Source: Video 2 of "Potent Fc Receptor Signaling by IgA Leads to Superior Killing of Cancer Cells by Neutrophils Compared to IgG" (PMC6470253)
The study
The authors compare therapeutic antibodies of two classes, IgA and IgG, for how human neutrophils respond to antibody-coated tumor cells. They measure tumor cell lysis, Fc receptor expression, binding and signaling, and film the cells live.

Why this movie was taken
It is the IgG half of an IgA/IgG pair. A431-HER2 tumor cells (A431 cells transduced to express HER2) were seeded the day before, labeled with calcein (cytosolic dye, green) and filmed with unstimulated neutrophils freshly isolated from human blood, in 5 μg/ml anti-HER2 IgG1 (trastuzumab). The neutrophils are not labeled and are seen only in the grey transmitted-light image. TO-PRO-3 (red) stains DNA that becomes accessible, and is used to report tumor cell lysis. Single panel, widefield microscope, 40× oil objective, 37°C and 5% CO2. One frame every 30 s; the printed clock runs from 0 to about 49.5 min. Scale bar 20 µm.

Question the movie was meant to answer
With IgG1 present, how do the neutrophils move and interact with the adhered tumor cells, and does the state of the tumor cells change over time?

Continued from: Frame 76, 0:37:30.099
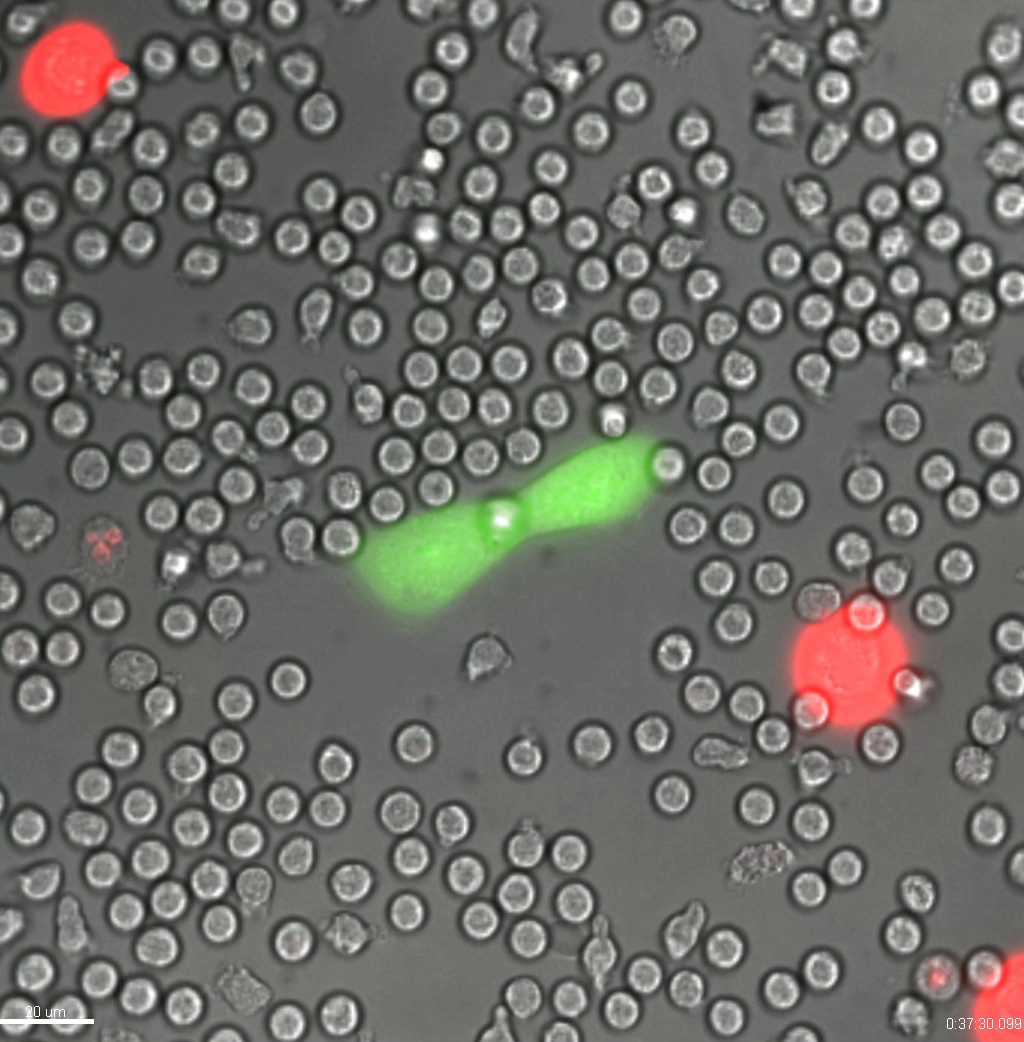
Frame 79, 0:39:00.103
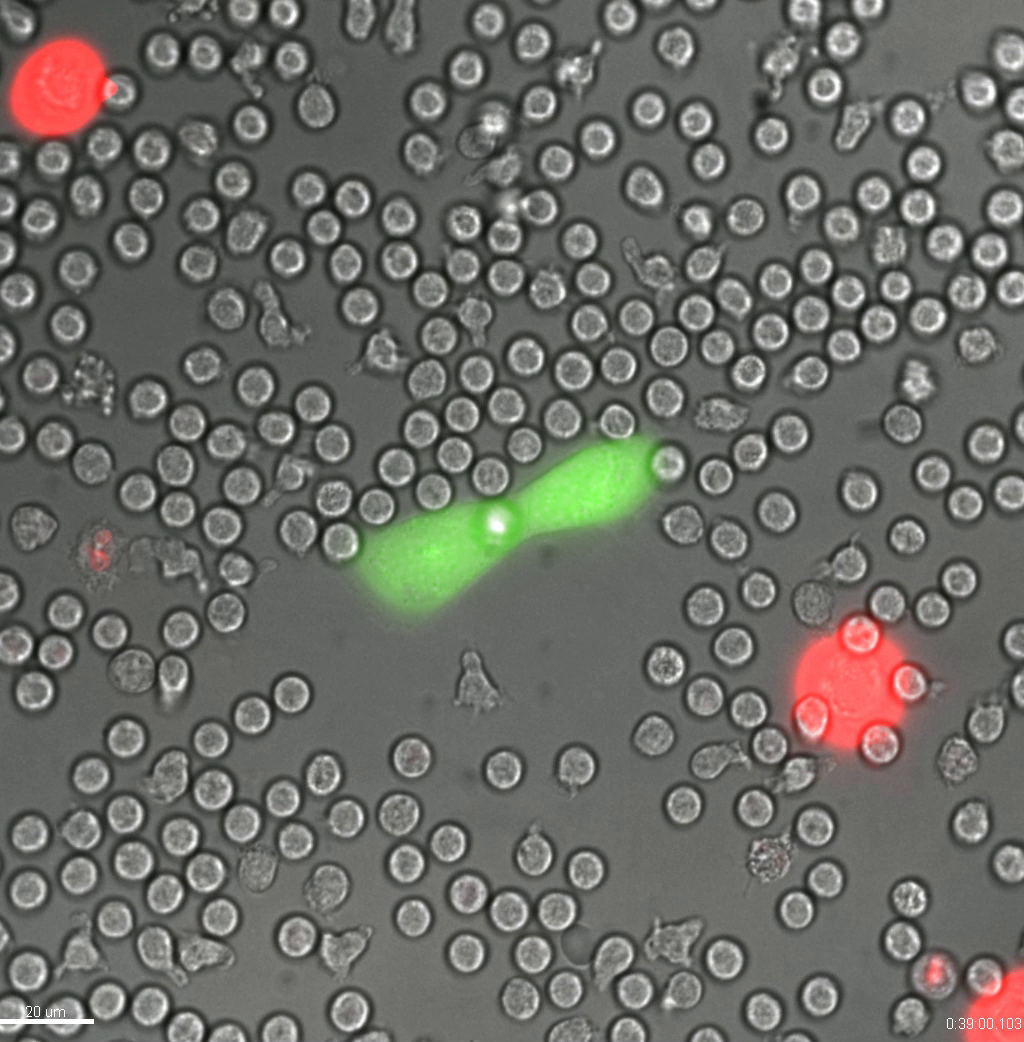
The crawler on the pair's upper margin settles into an ordinary round cell at the tumor edge. It loses its bright, thickened look by 38:00 and barely moves. Its patrol ends in contact without visible spreading, so at this edge IgG1 has at most held it. The pair keeps its calcein and excludes TO-PRO-3, while the neutrophil below crawls about 5 µm farther away.

At the dead tumor cell, the outer-rim neutrophil that I had mostly off the rim is round against it again, so its adhesion was not lost. The body shifts about 4 µm downward; the top neutrophil travels with it, and the granular one is left behind.

Several bright, compact cells flatten again, supporting reversible contraction. One sends a broad, ruffled edge toward the distant TO-PRO-3-positive neutrophil, perhaps probing a dying cell, though chance would look similar.

Near the third dead body, a neutrophil's TO-PRO-3 spot enlarges and brightens, probably because its membrane is failing, though ingested DNA remains possible.

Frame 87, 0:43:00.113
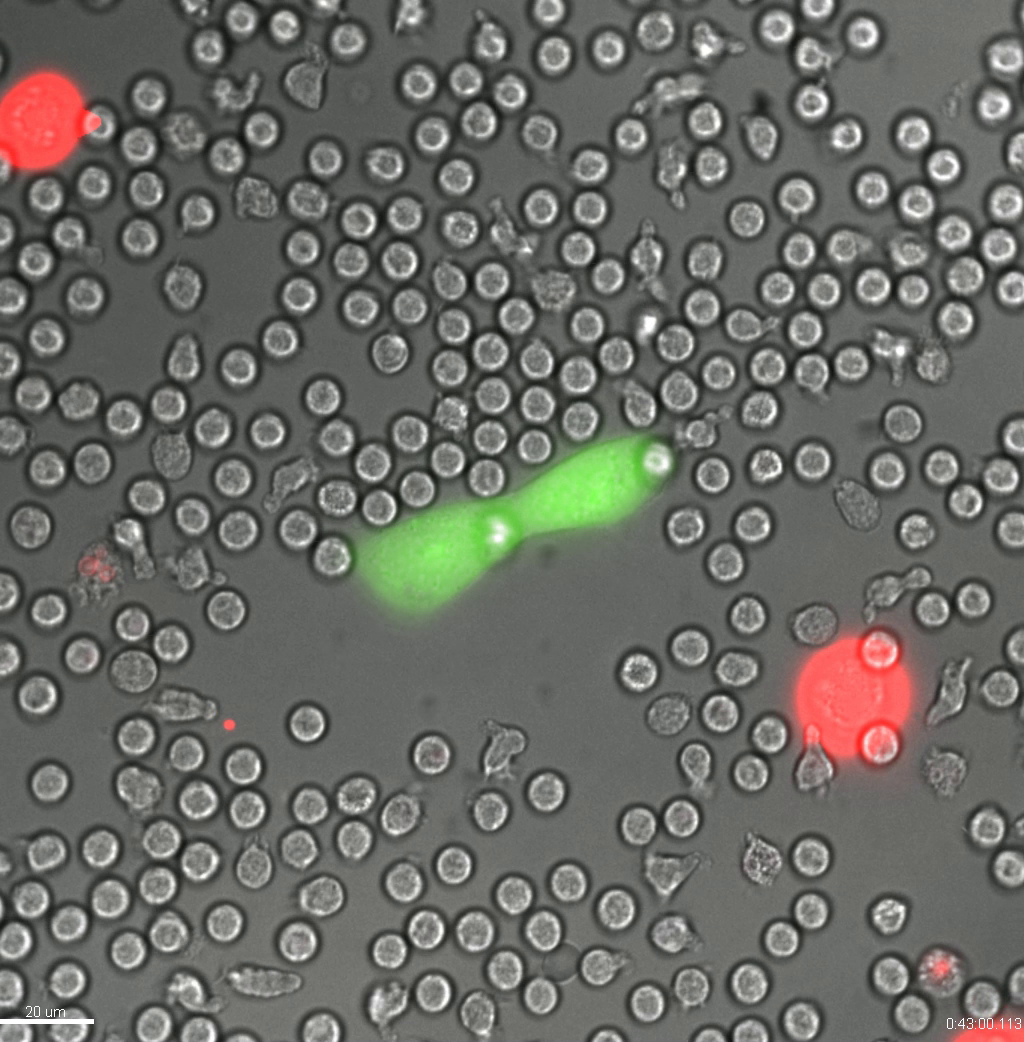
A round neutrophil stays attached to the dead tumor cell farther from the pair and travels with it as it drifts, even though it does not spread or engulf. The body's TO-PRO-3-positive cone now points at this neutrophil and increasingly overlaps it by 43:00. The cone was already there when the body entered, and its tip has since pointed at a different neutrophil, so it is probably a protrusion of the dead cell rather than material this neutrophil has drawn out. Stable grip without uptake could come from Fcγ receptors on residual trastuzumab or receptors for death signals; no stained piece separates.

At the nearer dead cell, the outer-rim neutrophil elongates and leaves. A lower one stretches until only a narrow process reaches the rim, where TO-PRO-3 is probably overlap. The upper and lower round contacts persist.

On the living pair, the tip neutrophil moves about 3 µm inward and becomes highly refractile, and the waist one shifts another 2 µm over the tumor; both probably lie on the tumor surface. The pair still retains calcein and excludes TO-PRO-3, so closer contact brings no visible lysis.

Elsewhere a heavily blebbed neutrophil withdraws its blebs, again showing reversibility. The distant TO-PRO-3-positive neutrophil develops rounded edge protrusions, consistent with dying.

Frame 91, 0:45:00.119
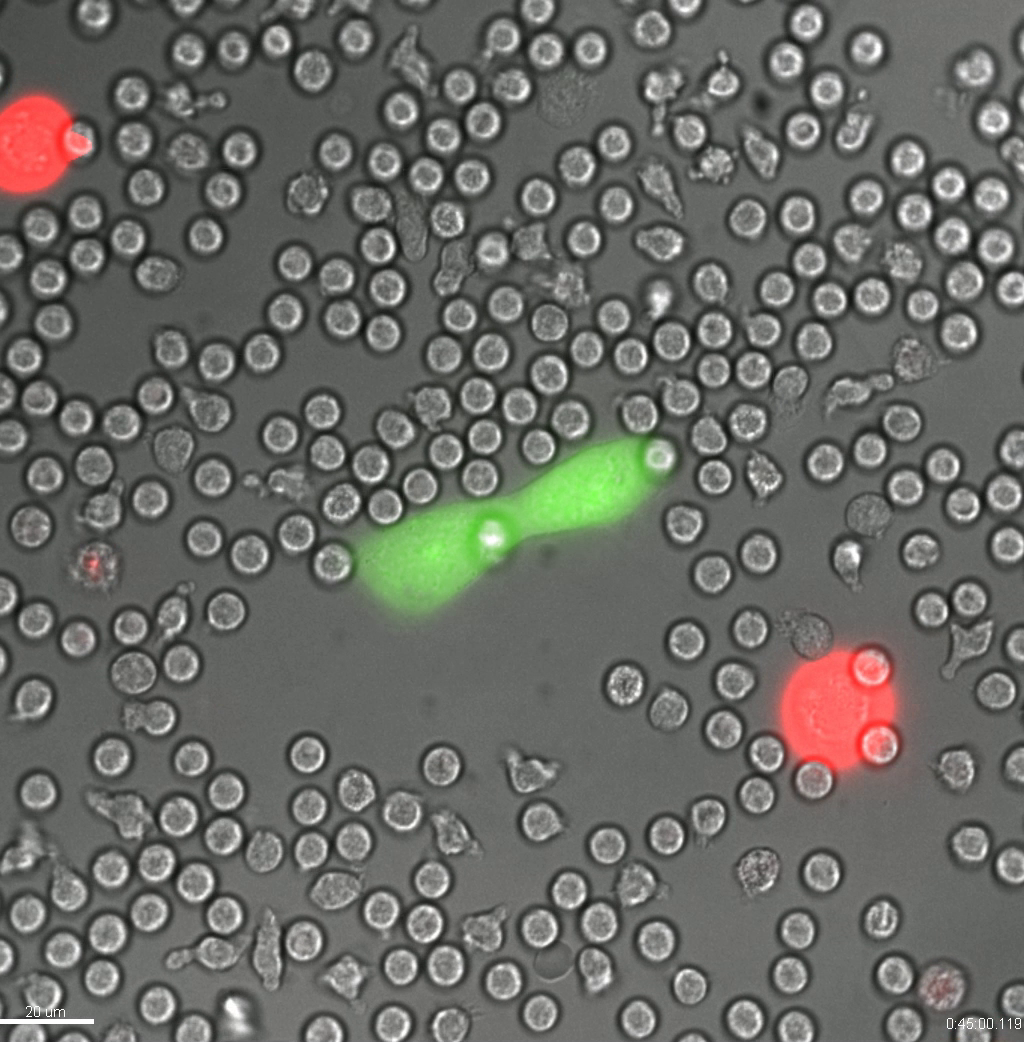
The farther dead tumor cell and its round neutrophil stay linked as the body drifts, and the overlap between them changes. By 45:00 the TO-PRO-3-positive cone lies as a broad wedge almost across the neutrophil. The neutrophil keeps its round outline and nothing separates, so the fixed cone of the dead cell lying over or under it explains this better than Fcγ receptor-driven trogocytosis, though a small bite could escape notice.

At the nearer dead cell, the stretched lower neutrophil rounds up against the rim by 44:30, helped by the body moving about 4 µm toward it. No stained tongue remains, so the TO-PRO-3 over its process was probably overlap.

The waist neutrophil shifts about 2 µm over the living pair, while the tip one becomes less refractile, which weakens my climbing interpretation for that cell. The pair retains calcein and excludes TO-PRO-3.

The bright spot in the neutrophil beside the departing third dead body becomes diffuse and faint by 43:30 and stays so. Spreading nuclear DNA could explain this, but so could a focus change.

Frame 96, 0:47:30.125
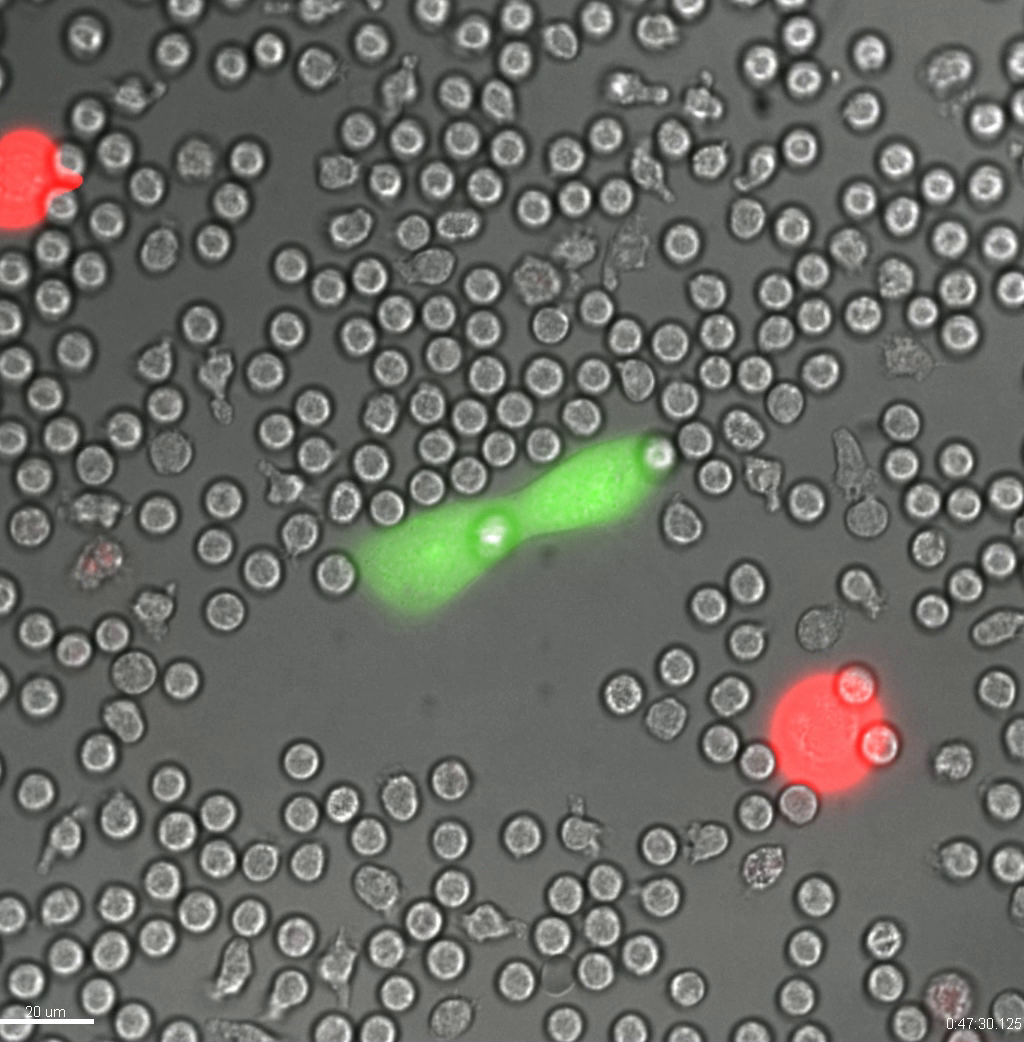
The TO-PRO-3-positive cone on the farther dead tumor cell slides past the neutrophil it overlapped, without being taken. It shifts toward the neutrophil's lower side at 45:30 and projects beyond it by 46:30. By 47:30 it is a pointed process between this neutrophil and a second round one, which the dead cell has drifted against. Its point is free of both and its shape is kept, as expected of a protrusion of the dead cell that neighbors merely press against. The first neutrophil nevertheless stays attached, so adhesion and uptake are separable here.

The nearer dead cell moves about 5 µm; its upper and lower neutrophils travel with it, while the outer one stays put and still overlaps the rim.

The distant TO-PRO-3-positive neutrophil narrows and changes outline, so it may still be motile, reopening debris uptake.

The living pair retains calcein and excludes TO-PRO-3, and its tip and waist neutrophils hardly move: adhesion in IgG1 persists without visible lysis.

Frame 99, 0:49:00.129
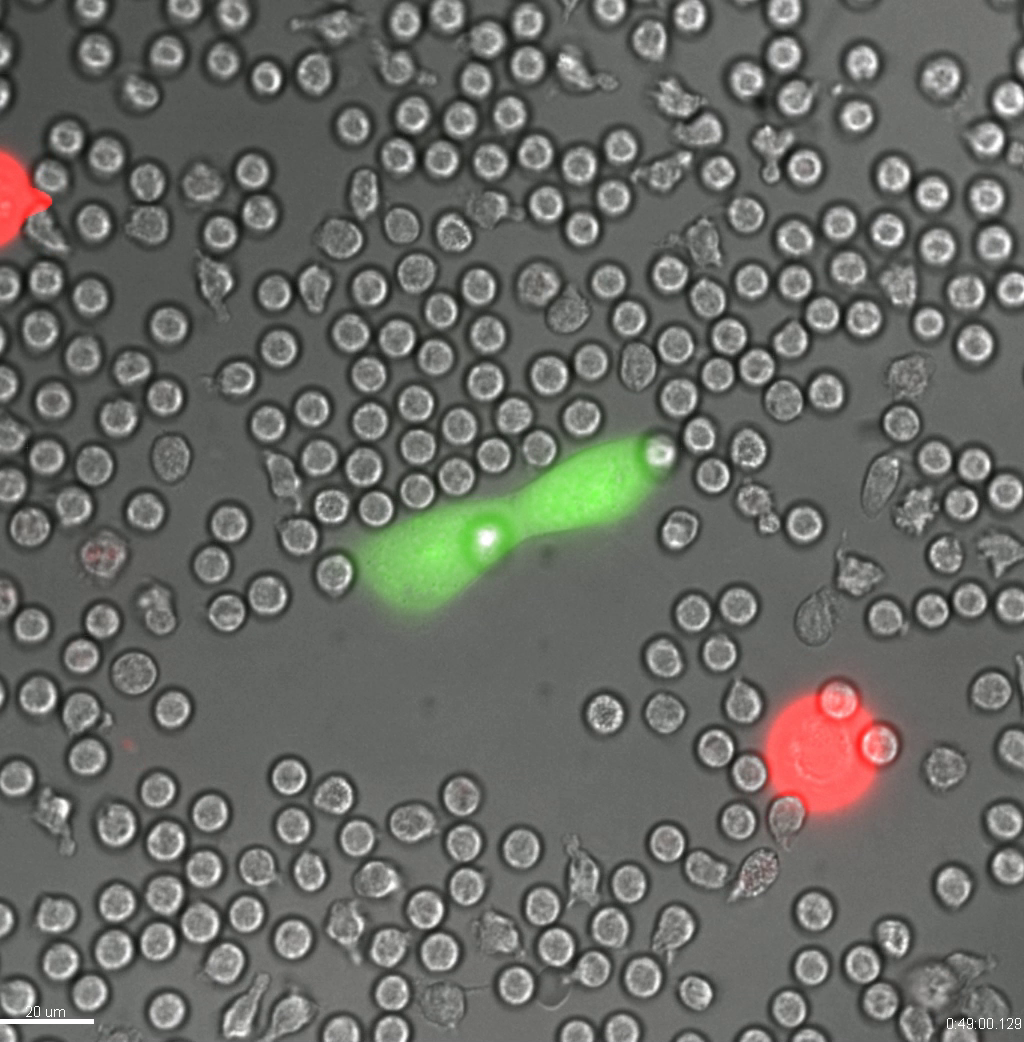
A round neutrophil can switch to a polarized state after meeting a dead tumor cell. At the farther one, the lower neutrophil it drifted against is still round at 48:00, elongates along the rim by 48:30 and is wedge-shaped, with its narrow end pointing away, by 49:00. Contact through residual trastuzumab or death signals may trigger this, but neutrophils touching no target do the same. The upper one stays round, and the TO-PRO-3-positive cone still projects free, supporting a protrusion rather than trogocytosis.

The nearer dead cell drifts about 4 µm. Its upper neutrophil follows, while a lower one narrows into a tail pointing away. Just below, a neutrophil with TO-PRO-3 specks also elongates and grows a tail; such organized polarity favors carried debris over a failed membrane.

The living pair retains calcein and excludes TO-PRO-3, with its tip and waist neutrophils still compact. After 49 min in IgG1, the movie shows patrolling and lasting contacts, but no swarm and no visible lysis of this pair.

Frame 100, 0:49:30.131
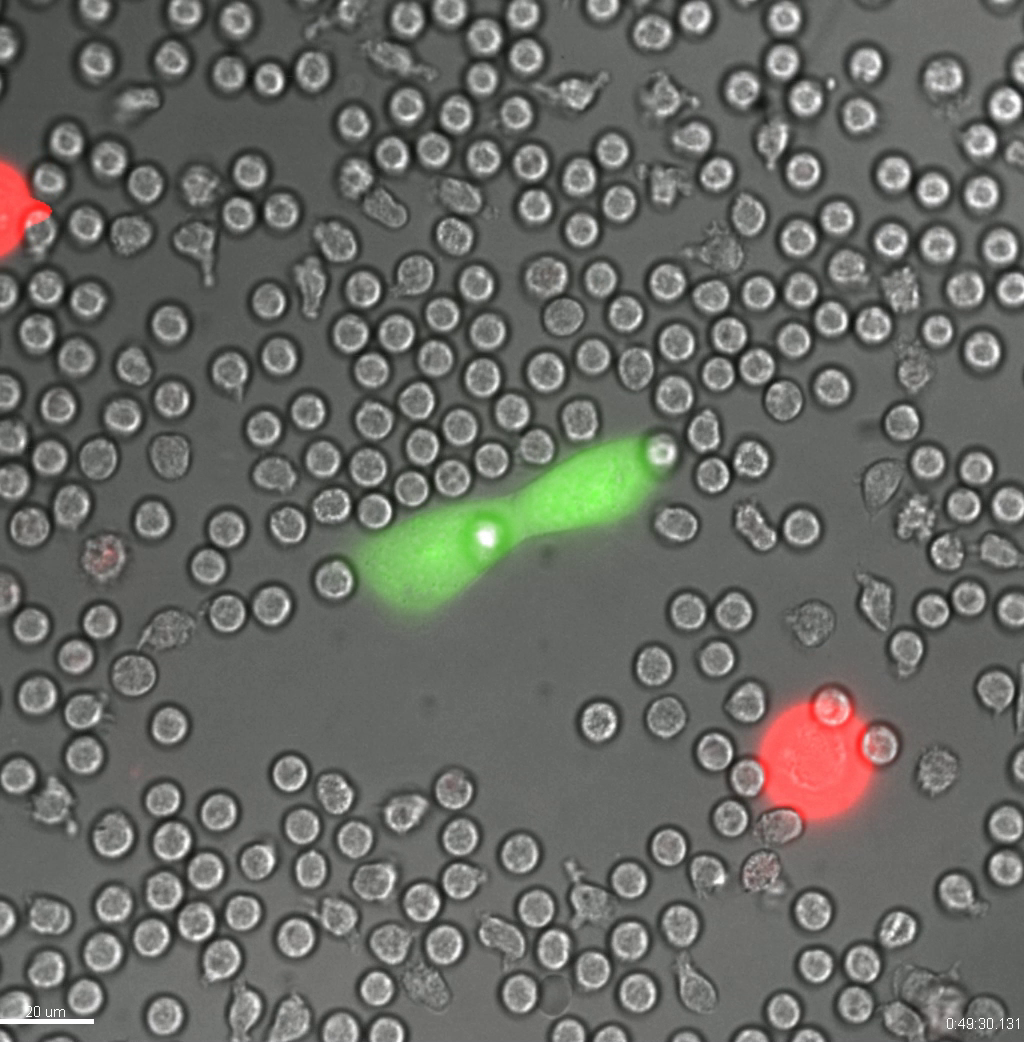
Neutrophil polarity collapses within 30 s, so the shape changes at the dead tumor cells were transient. At the farther one, the lower neutrophil that had become wedge-shaped is compact again, still touching the body and partly overlapped by the TO-PRO-3-positive cone; contact did not commit it to spreading or engulfment. The lower cell on the nearer body and the TO-PRO-3-speckled neutrophil below it also draw in their tails, probably by actomyosin contraction. The upper cell still travels with that body.

Motility remains vigorous: one polarized neutrophil crawls about 9 µm away from the living pair, tail behind, so the lack of massing is not due to immobility.

The living pair ends with its outline and calcein intact, its nuclei excluding TO-PRO-3, and its tip and waist neutrophils compact. Over 49.5 min, IgG1 accompanied lasting contact without visible swarming or lysis of this pair. Weak Fcγ receptor signaling could explain that, but one target pair and no antibody-free comparison cannot establish it.

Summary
Trastuzumab should coat HER2 on the tumor cells, so that neutrophils can bind its Fc tails through Fcγ receptors; the movie shows the contacts but not the receptors. From 0:00, polarized neutrophils patrol among round, weakly attached ones, alternately protruding and contracting, sometimes within 30 s. One at the living pair's tip loses its blebs and presses in by 6:30; another sits at the waist. Both stay compact to 49:30, but the waist cell creeps roughly 10 µm from the notch onto the tumor. A patroller crawls along the upper margin from 32:30 to 35:30, contracts, and is round by 39:00. Tumor-sized TO-PRO-3-positive bodies drift in already stained from about 10:00. Neutrophils grip, probe and release them, and some travel with them, but none visibly engulfs one. The nearest body's stained profile widens from about 23 to 27 µm between 13:00 and 33:00, probably by swelling or flattening. A stained cone on another is seen from 31:00, before the neutrophil beside it overlaps it, so it is probably a dead-cell protrusion rather than a bite. The living pair retains calcein and excludes TO-PRO-3 throughout.

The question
With IgG1 present, neutrophils move vigorously but do not converge; they touch the adhered tumor cells, and a few stay for most of the movie without spreading widely. Neutrophil cover beside the pair stays at about 0.8 of that in the open field from start to end. The tumor pair keeps its outline and excludes TO-PRO-3; calcein dims by only about 10%, as bleaching or slow leak could cause. The paired IgA2 movie shows what attack looks like: cover beside the tumor cells rises from about a third of the open-field value to nearly twice it within 11 min, the tumor cells contract, and calcein loss with TO-PRO-3 entry begins at about 20 min. For this field and period the answer is therefore clear: contact without swarming or visible lysis. For IgG1 generally it is only partial. There is one target pair, about 50 min of filming and no antibody-free control. Small membrane bites or slow, later killing could be missed. Pre-stained bodies also drift through the IgA2 field, so they do not report killing here. FcγRIIIb competing with FcγRIIa for IgG, shown with trastuzumab and freshly isolated neutrophils [PMC6363688], could contribute, but this movie does not test it.

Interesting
1. Round neutrophils line the pair's upper margin while the area below becomes nearly empty. Loose round cells drift steadily downward, by tens of micrometers over the movie, while the pair stays fixed. The tumor may simply block drifting cells, so some contacts may be passive. Likely; test with inert beads, a leveled chamber or uncoated targets.

2. Round cells rise from about 40% of the neutrophils at 0:00 to about 75% by 28:30, while the number in the field stays near 240. Activation from isolation may be subsiding, though exchange across the field edge could contribute. The trend is clear, the cause uncertain. Score shapes in tracked cells, with and without antibody or tumor cells.

3. Some shape-changing neutrophils carry TO-PRO-3 specks, and one distant cell shows a lobed signal (35:30–43:00) yet later changes outline. They may carry dead-cell DNA, or their membranes may leak while they are still partly active. Low confidence for any one cell. Prelabel tumor DNA, add a neutrophil membrane marker, image confocally and test DNase.

